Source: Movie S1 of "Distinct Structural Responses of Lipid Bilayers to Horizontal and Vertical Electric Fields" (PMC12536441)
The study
The authors combine molecular dynamics simulations with bright-field imaging of artificial planar lipid bilayers to ask how electric fields in the plane of the membrane (horizontal) and across it (vertical) affect bilayer structure. No cells are filmed.

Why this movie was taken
It belongs to the horizontal voltage experiments. A DOPC–cholesterol bilayer is formed across a microaperture about 100 µm wide in a Teflon film. Organic solvent (n-hexadecane is used) remains as a bulk phase, the torus, surrounding the bilayer. Two electrodes on opposite edges of the aperture apply the horizontal voltage (V_Horz), here DC 4 V, cycled 10 s ON and 10 s OFF. The vertical voltage is presumably held at 0 mV, as in the main experiment, but this is not stated for the movie itself. Single panel, label-free bright field, greyscale. A printed label gives the V_Horz state. Playback is at 4× speed; no clock is printed. Scale bar 50 µm.

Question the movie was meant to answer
Does the area of the bilayer differ between voltage ON and OFF periods, and how does it behave over repeated cycles?

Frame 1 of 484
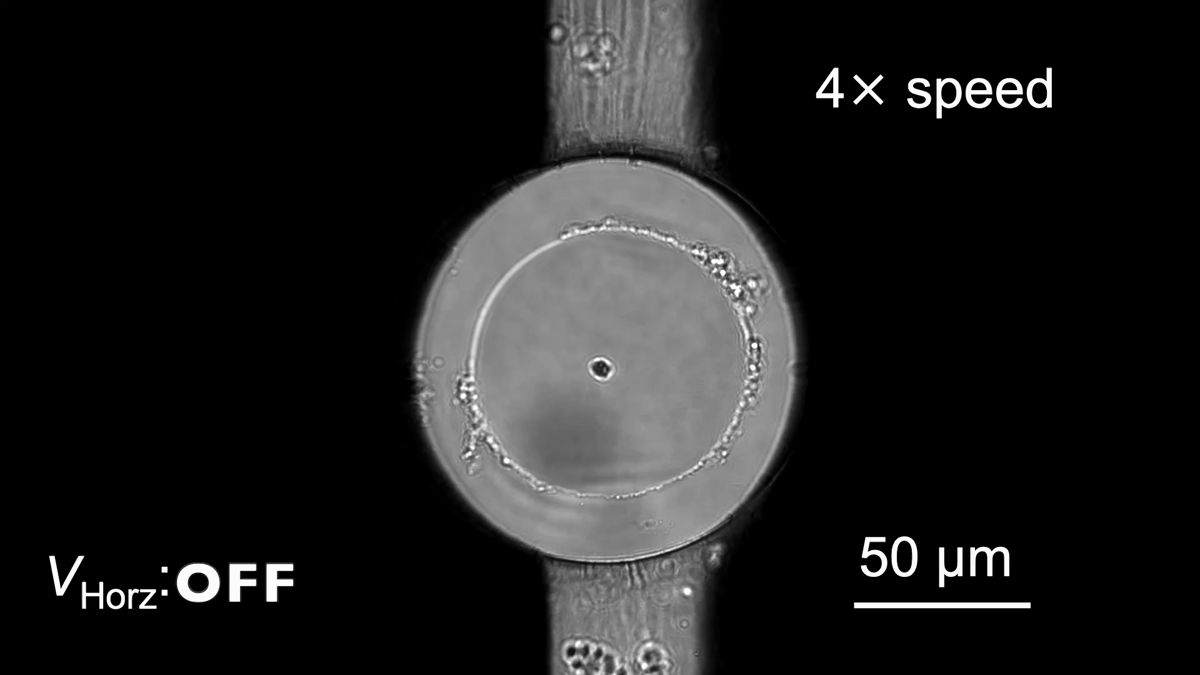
The system is a cell-free DOPC–cholesterol bilayer: two lipid monolayers zipped together tail to tail, spanning a hole in a Teflon film. Around it, the monolayers separate and coat the torus, a reservoir of hexadecane holding dissolved lipid that joins the thin membrane to the thicker aperture rim. The bilayer edge is therefore not fixed. It sits where bilayer tension balances the tensions of the two monolayers at their contact angle (the same balance is used to describe other free-standing bilayers, PMC5159868), and it can move outward as solvent is squeezed out and more monolayer zips together, or inward as they part. Area can thus change without individual lipids stretching much. The experiment asks whether 4 V across the membrane plane shifts that balance, and whether the shift reverses over cycles. The opaque areas flanking the aperture are probably the electrodes, with the clear strips being the gap between them.

With the voltage off, the bilayer is intact and nearly round, roughly 76 µm across in an aperture of about 109 by 115 µm, leaving an annulus of torus. Refraction at the solvent edge marks the boundary. Beads clustered along much of it are probably solvent droplets or lipid aggregates, which could locally pin the edge; the small round body within the bilayer is probably a trapped solvent lens. One frame cannot show whether the area is at equilibrium.

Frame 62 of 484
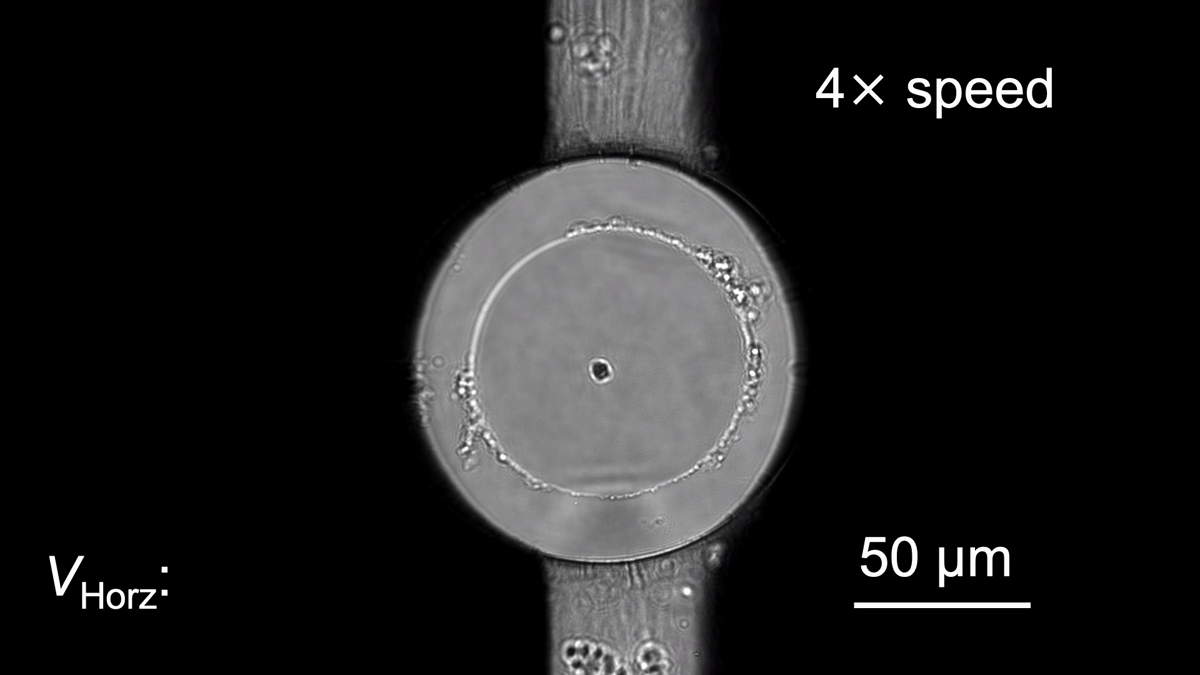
With no horizontal voltage, the bilayer holds a steady area: its edge keeps the same outline within the torus, about 76 µm across, through most of an OFF period (about 8 s), with its area rising by only about 0.2%. The tensions of the bilayer and the two monolayers therefore look close to balanced at the edge, with no net unzipping and almost no slow solvent drainage. This gives a baseline against which a change under voltage can be judged.

The edge is mechanically quiet but still fluid. Its beads creep clockwise together at about 0.2 µm/s, some 1.5 µm in all, while the bilayer itself stays centred and the lens wanders by about a micrometre. Slow flow in the torus or bath probably carries them. That weakens the earlier suggestion that they pin the edge, at least against sliding along it. The diffuse shadows that came and went were probably out-of-focus material in the bath, not thickness changes in the membrane. The state label is now blank, so this frame cannot be assigned to ON, and no response is visible yet.

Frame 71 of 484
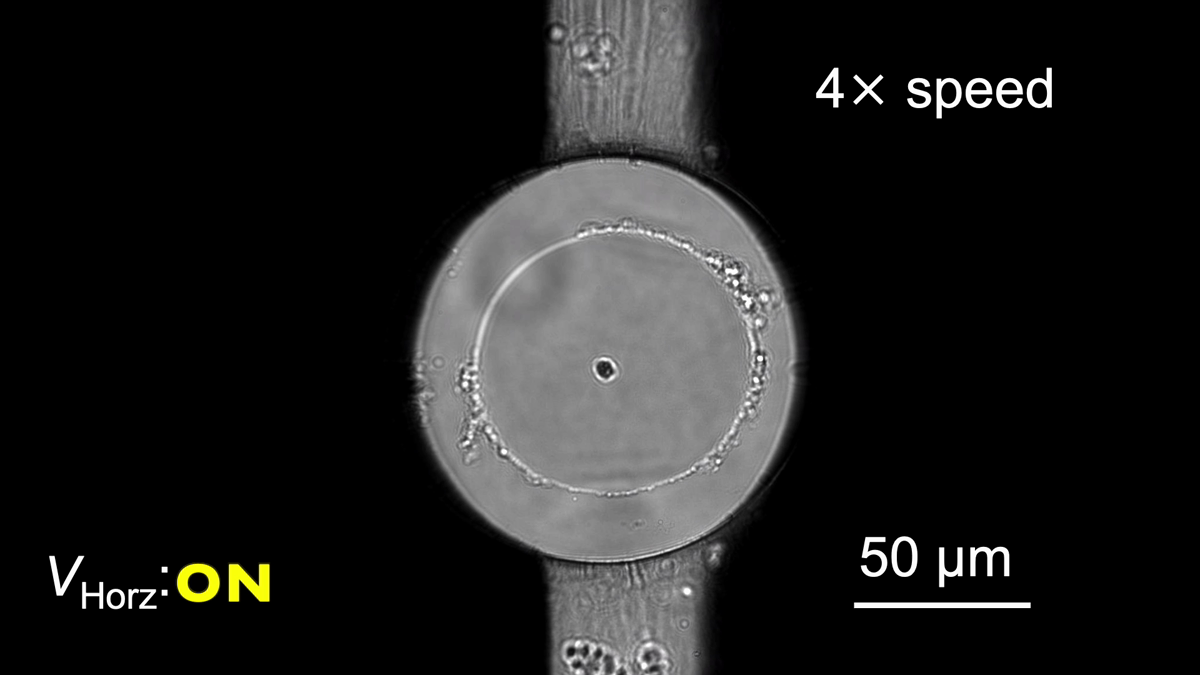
The horizontal voltage is now ON, and the bilayer both shrinks and shifts sideways within about its first second. Its area falls by nearly 2%: the edges facing both clear strips draw in by about 0.6–1 µm, which a shift toward an electrode cannot explain, so the monolayers are probably unzipping as hexadecane enters the torus. Loss begins as the ON label appears, and about half of it comes in the first quarter second. At the same time the whole bilayer and its lens move about 1.2 µm away from the branched bead cluster, toward the presumed electrode on the opposite side, while the aperture rim stays put. The torus therefore widens behind the bilayer and thins ahead of it.

The bilayer had been centred and steady beforehand, so the field is a likely trigger, though one switch cannot prove it. The beads on the top arc slide about 3 µm clockwise, farther than the bilayer shift, so something also drives flow along the edge; those at the cluster and on the far side move about half as far.

A diffuse shadow crosses the bilayer edge without deforming it, supporting its origin in the bath and showing that the bath is flowing.

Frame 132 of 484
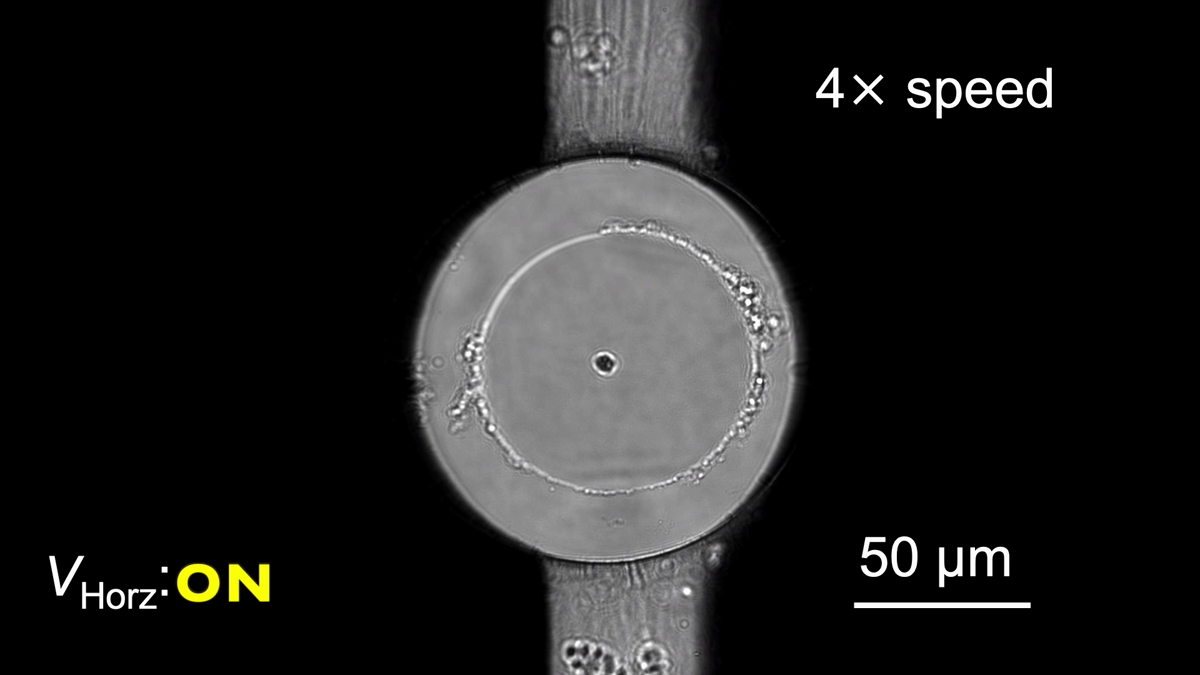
Through the rest of the first ON period, the bilayer stays intact, holds its sideways shift and goes on shrinking slowly while its edge circulates. Its area falls by another 1.4%, to about 3.4% below the resting value: the edge at the branched cluster draws in about 0.8 µm more, the edges facing the clear strips about 0.2–0.4 µm. Unzipping therefore has a slow phase after the fast start, still running at about 0.2% per second, as expected if hexadecane must drain through the torus. A voltage across the membrane does the opposite elsewhere, enlarging the bilayer as lipid enters from the solvent border (PMC9959114), so a stray vertical field would not simply explain the loss.

The bilayer moves another 0.7 µm toward the opposite electrode, mostly early, then stops there. The lens does not follow; it moves about 1.7 µm toward a clear strip.

Beads slide clockwise by about 6–8 µm all around the edge, near 0.8 µm/s, four times the OFF pace. Because they move in opposite directions on opposite sides, a simple electrophoretic pull toward one electrode cannot explain it. A swirl in the torus or the adjoining bath is more likely, probably strengthened by the field, although a slow one existed before.

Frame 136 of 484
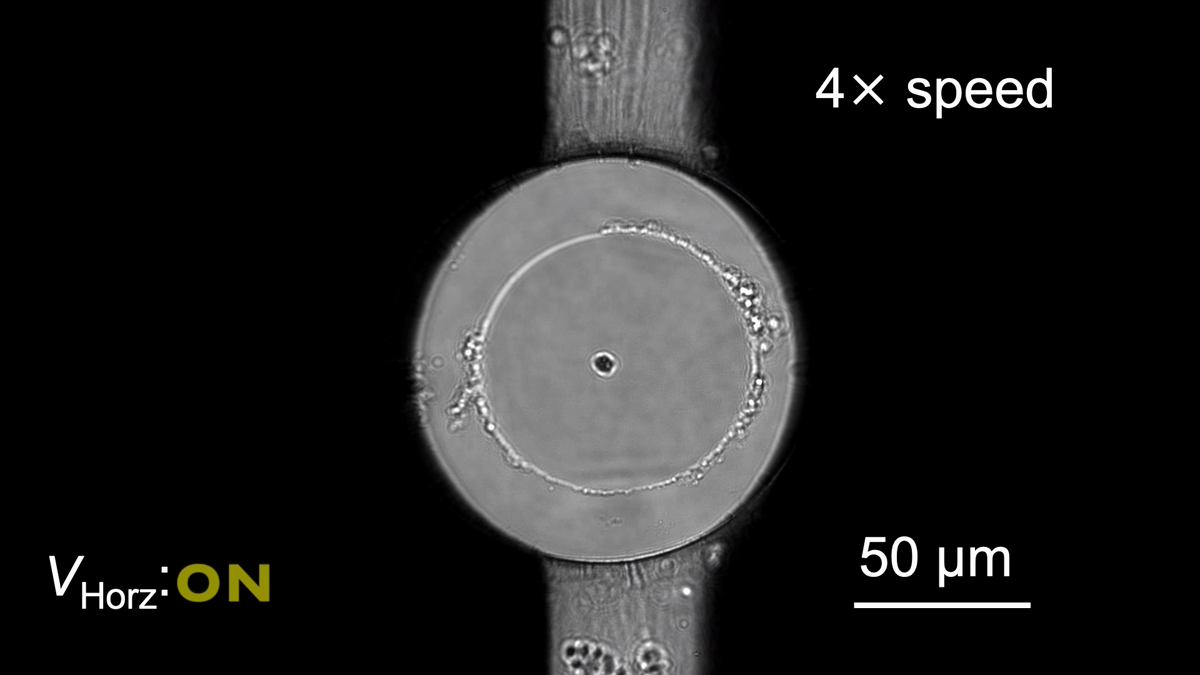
The bilayer does not visibly change as the ON period ends. Its edge, the opposite edge and the arcs facing the clear strips move by less than 0.1 µm in about half a second, and its area changes by about 0.1%, so the balance of tensions at the edge is not upset. The beads still creep clockwise by 0.3–0.4 µm all around, at about the pace of the preceding seconds. Whatever drives the circulation is therefore still acting, which suggests that the field is still on.

The fading ON label marks the approaching switch to OFF. The fade is probably an editing transition rather than a ramp in voltage, so the exact moment of switching is uncertain. The bilayer is best read as close to a steady state under voltage, with slow solvent redistribution continuing. This gives a reference, taken at reduced area and with the bilayer shifted away from the cluster, for judging how fast the edge recovers when the field drops.

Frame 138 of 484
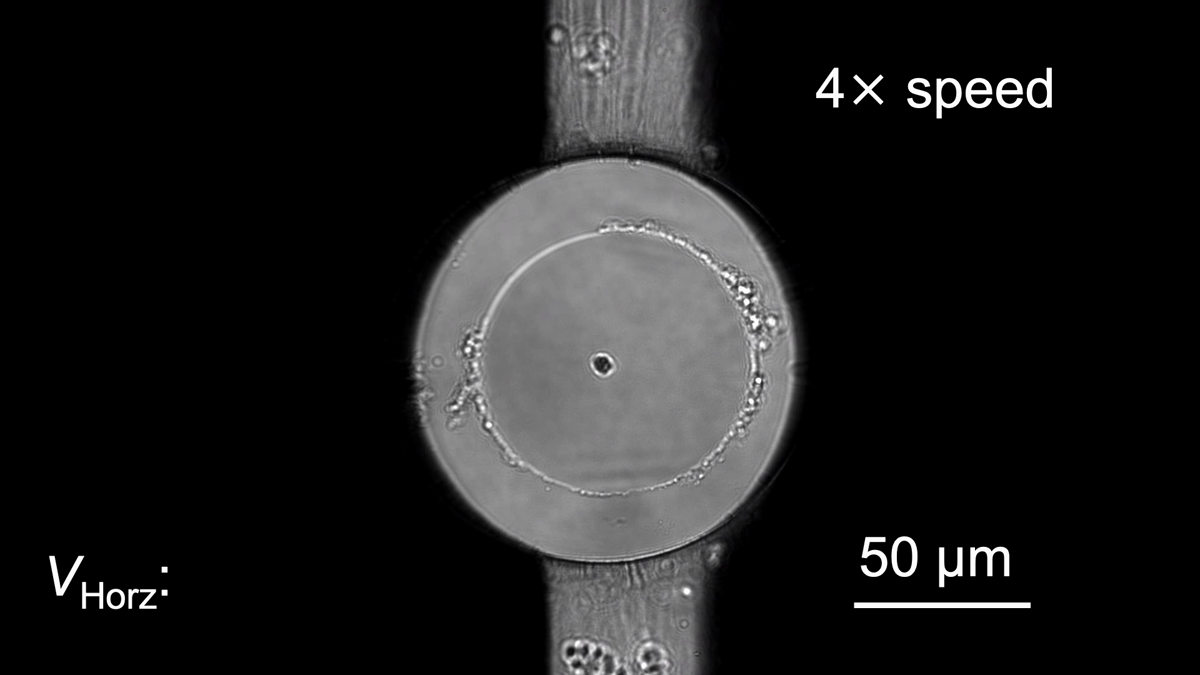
The bilayer begins to re-zip almost as soon as the ON label disappears, regaining about 1.1% of its area in roughly a quarter of a second. The edges facing both clear strips move out by about 0.35 and 0.55 µm and the cluster edge by about 0.3 µm, while only the opposite edge draws in, by about 0.2 µm. The outward steps lead, and the sideways return, about 0.3 µm so far, is only starting. Part of the area change is thus fast, so it does not all wait for slow hexadecane drainage; the resolution is too coarse to say whether this first step is elastic or a quick local re-zipping at the edge.

Beads move toward the cluster side on both arcs: those on the top arc slide about 0.7 µm counterclockwise, those at the cluster and on the arc facing the other clear strip 0.7–0.9 µm clockwise. This is a flow toward one electrode rather than a simple reversal of the circulation. One switch cannot prove that the field controls it. A diffuse darkening over part of the bilayer and torus resembles the earlier bath shadows and is not evidence of membrane thickening.

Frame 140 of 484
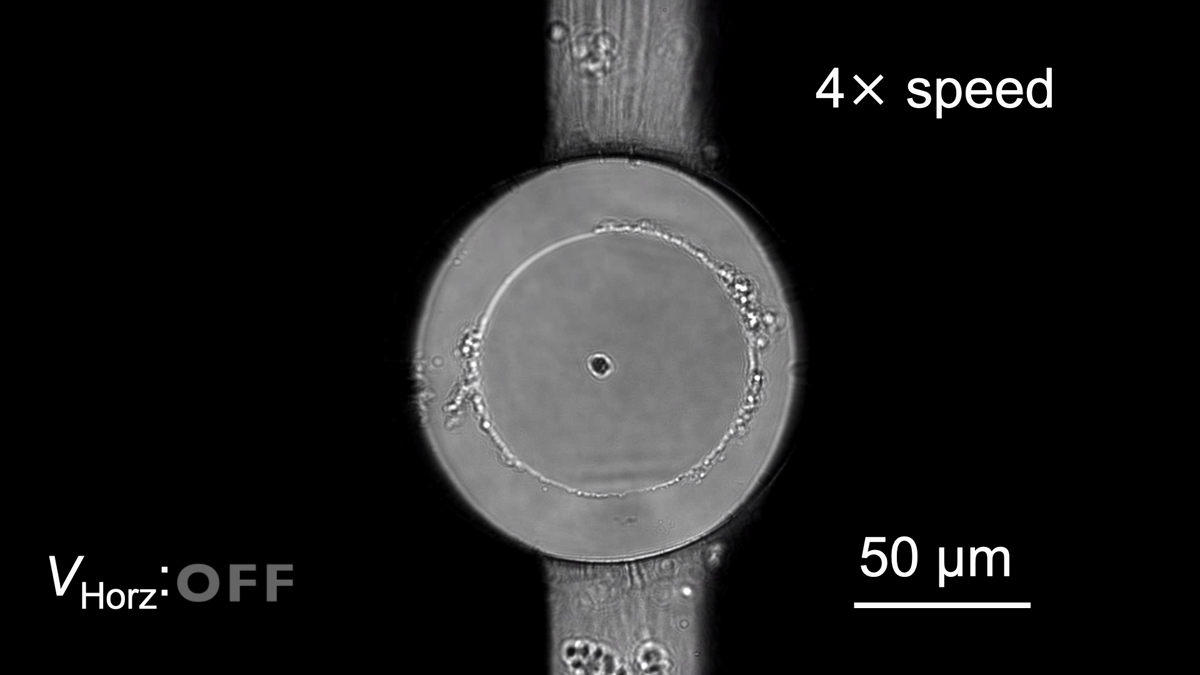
The bilayer slides back toward the presumed electrode beside the branched cluster while it goes on regaining area in the OFF state, which the label fading in now confirms. In about a quarter of a second the whole bilayer moves roughly 0.5 µm: the cluster edge advances about 0.5 µm and the opposite edge follows inward by about 0.4 µm. The trapped lens moves about 0.7 µm the same way. Area rises another 0.7%, seen most clearly where the edge facing one clear strip advances about 0.4 µm, which translation alone cannot give. Monolayers are therefore probably still re-zipping as hexadecane moves around the torus.

The top beads slide about 1.2 µm counterclockwise and those on the far side about 0.5 µm the same way. The beads at the cluster hardly move along the edge and those on the arc facing the other strip still edge clockwise, so both arcs carry material toward the cluster side. The ON circulation has thus stopped, but what replaces it is mainly a flow back toward one electrode. The darkening is passing off the cluster side of the bilayer, further evidence that it was not membrane thickening.

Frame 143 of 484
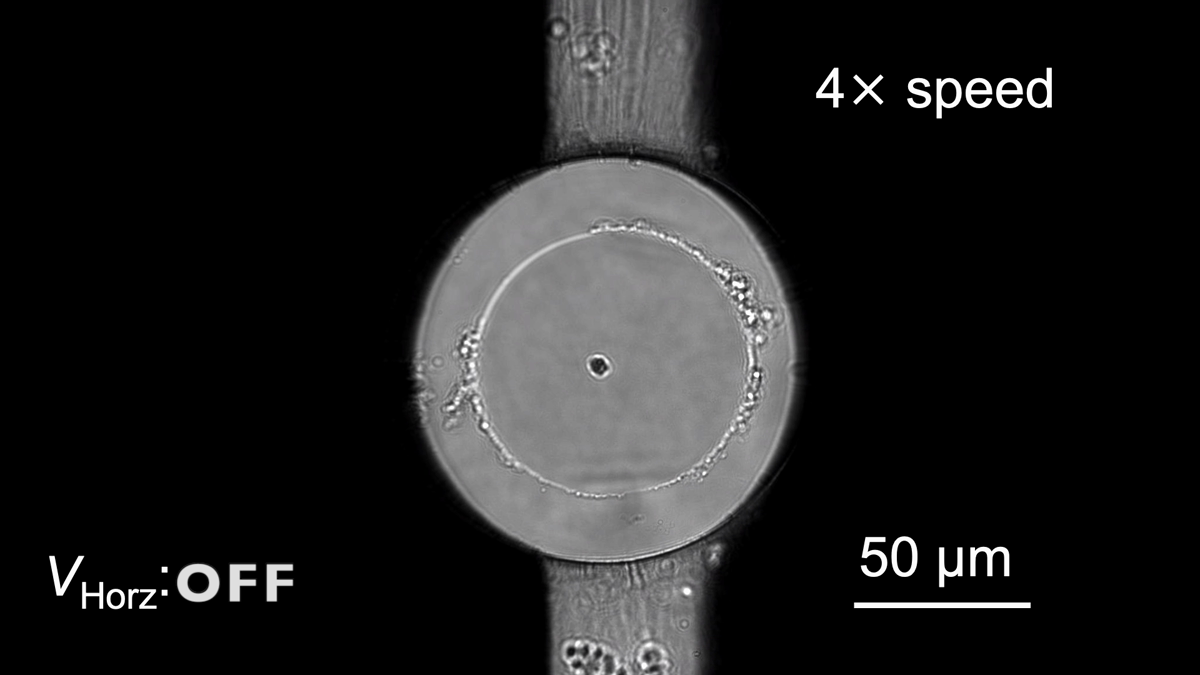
The bilayer keeps returning toward the cluster side and regaining area about half a second further into the OFF period. It moves another 0.4 µm, with the cluster edge advancing 0.4 µm and the opposite edge following inward by 0.3 µm. The pace, about 1 µm/s, is roughly half that of the preceding quarter second. Area rises by another 0.5%, so more than two thirds of what was lost under voltage has come back within a second. The shrinking steps suggest an exponential-like approach to rest, as expected when tension at the edge pulls against viscous hexadecane in the torus.

The top beads keep sliding counterclockwise by about 1.2 µm and the far-side beads by about 0.8 µm, while those at the cluster and on the arc facing the other clear strip barely move along the edge. Sliding is thus partly separate from movement of the whole membrane, and uneven around it.

At this scale, viscosity should stop fluid within milliseconds once a drive ends, so the beads cannot be coasting. Something must still be pushing them, perhaps uneven monolayer tension or torus pressure left by the ON period, or independent bath flow.

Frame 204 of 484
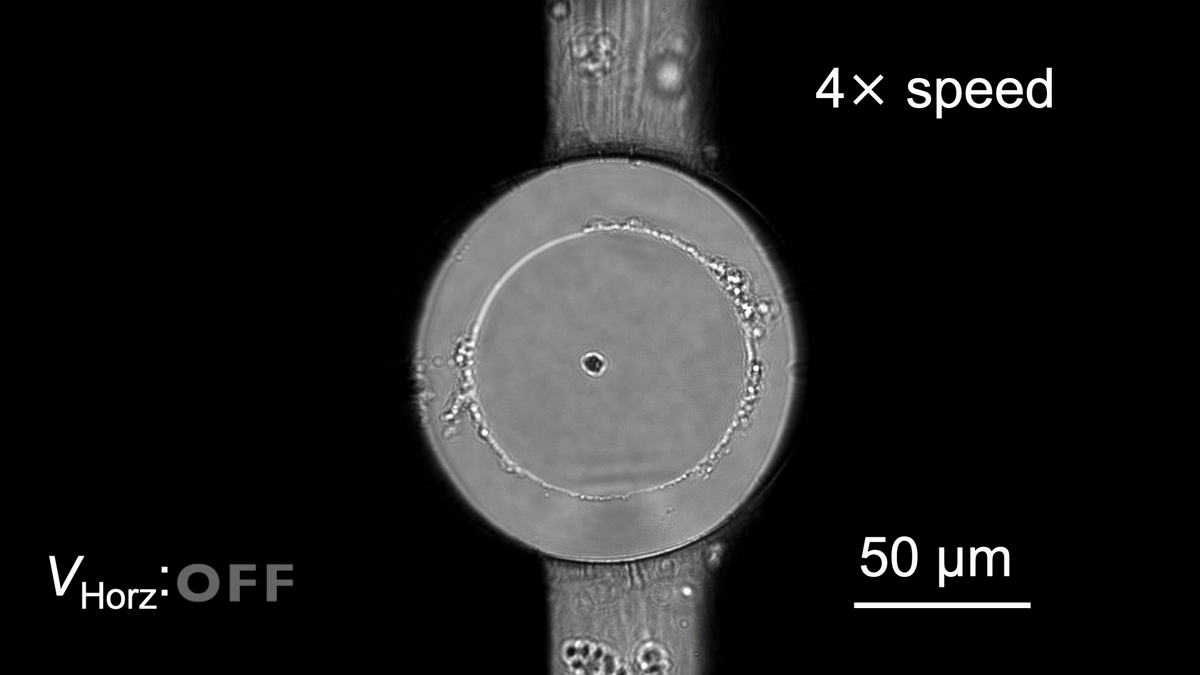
The bilayer completes its recovery over the rest of the OFF period, regaining about 2.3% of its area and ending roughly 1% larger than at the start. The edge at the branched cluster advances about 1 µm into the torus and the edges facing the clear strips move out by about 0.5 µm, while the opposite edge draws in by only 0.2 µm. Most of this comes in the first few seconds, then it slows to a creep. Adjoining monolayers probably close as hexadecane drains back, and the slight overshoot suggests some net thinning or drainage of the torus with cycling. The sideways return is complete; the lens moves about 1.5 µm toward the cluster side, mostly late.

Beads first slide counterclockwise by another 2–3 µm on the top arc and far side, then stop and turn slowly clockwise there by about 0.5 µm, while those at the cluster keep creeping counterclockwise by about 2 µm. Meanwhile, an out-of-focus body crosses the aperture from one strip to the other at roughly 35 µm/s without denting the bilayer. The bath is therefore flowing with the voltage off and could contribute to the sliding. The fading label marks the approaching switch.

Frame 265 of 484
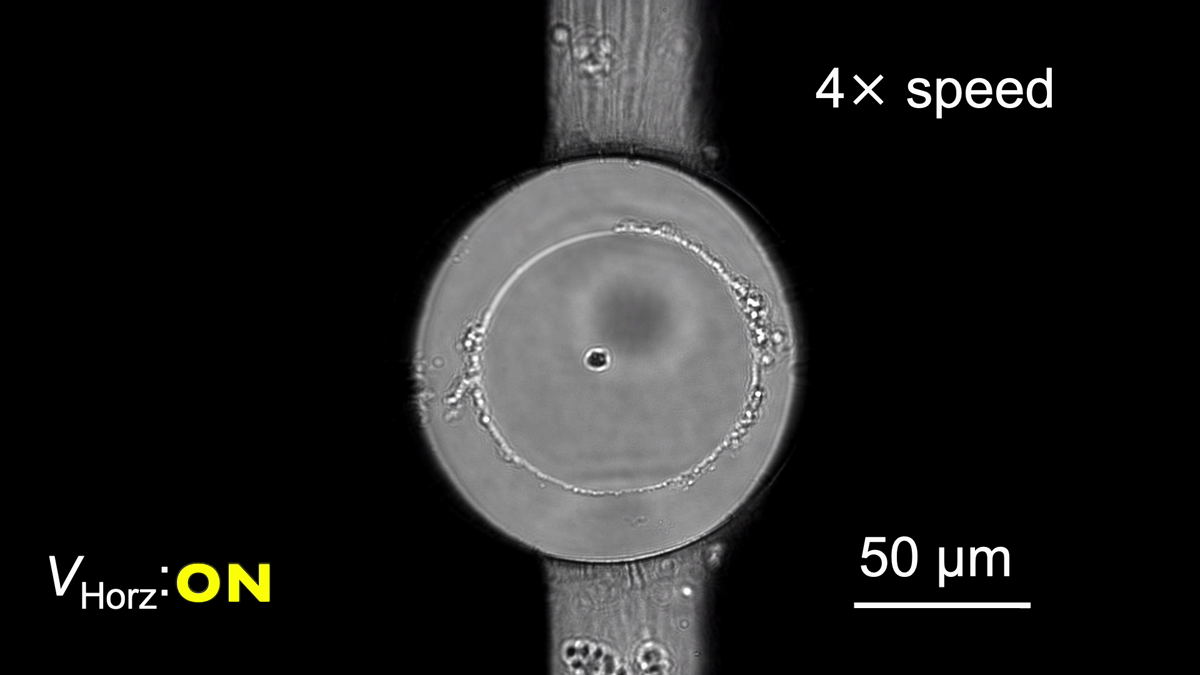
The bilayer loses about 2.8% of its area during the second ON period, probably by partial unzipping of its monolayers, repeating the first. It does nothing for roughly a second after the ON label appears, then responds abruptly, so the label probably leads the real switch here. A third or so of the loss comes in the first quarter second; the rest slows to a creep. The edge at the branched cluster draws in by about 2 µm, the edges facing the clear strips by about 0.9 and 1.3 µm, and the opposite edge advances about 1.6 µm. The membrane therefore shifts nearly 2 µm toward the opposite electrode while it shrinks, with hexadecane filling the vacated torus. The sideways shift settles within a few seconds, but area still falls slowly, so the edge is only nearing a new tension balance. How the field alters that balance is unresolved.

Beads turn clockwise again, by 9 µm on the top arc, 6 µm on the far side and 4 µm at the cluster, where they first slip back slightly as the bilayer moves. This repeat strengthens the case for field-driven flow, perhaps electroosmotic or torus-driven, and makes unrelated bath flow a less likely main cause. A diffuse shadow drifting over the bilayer leaves its edge undented, consistent with bath material.

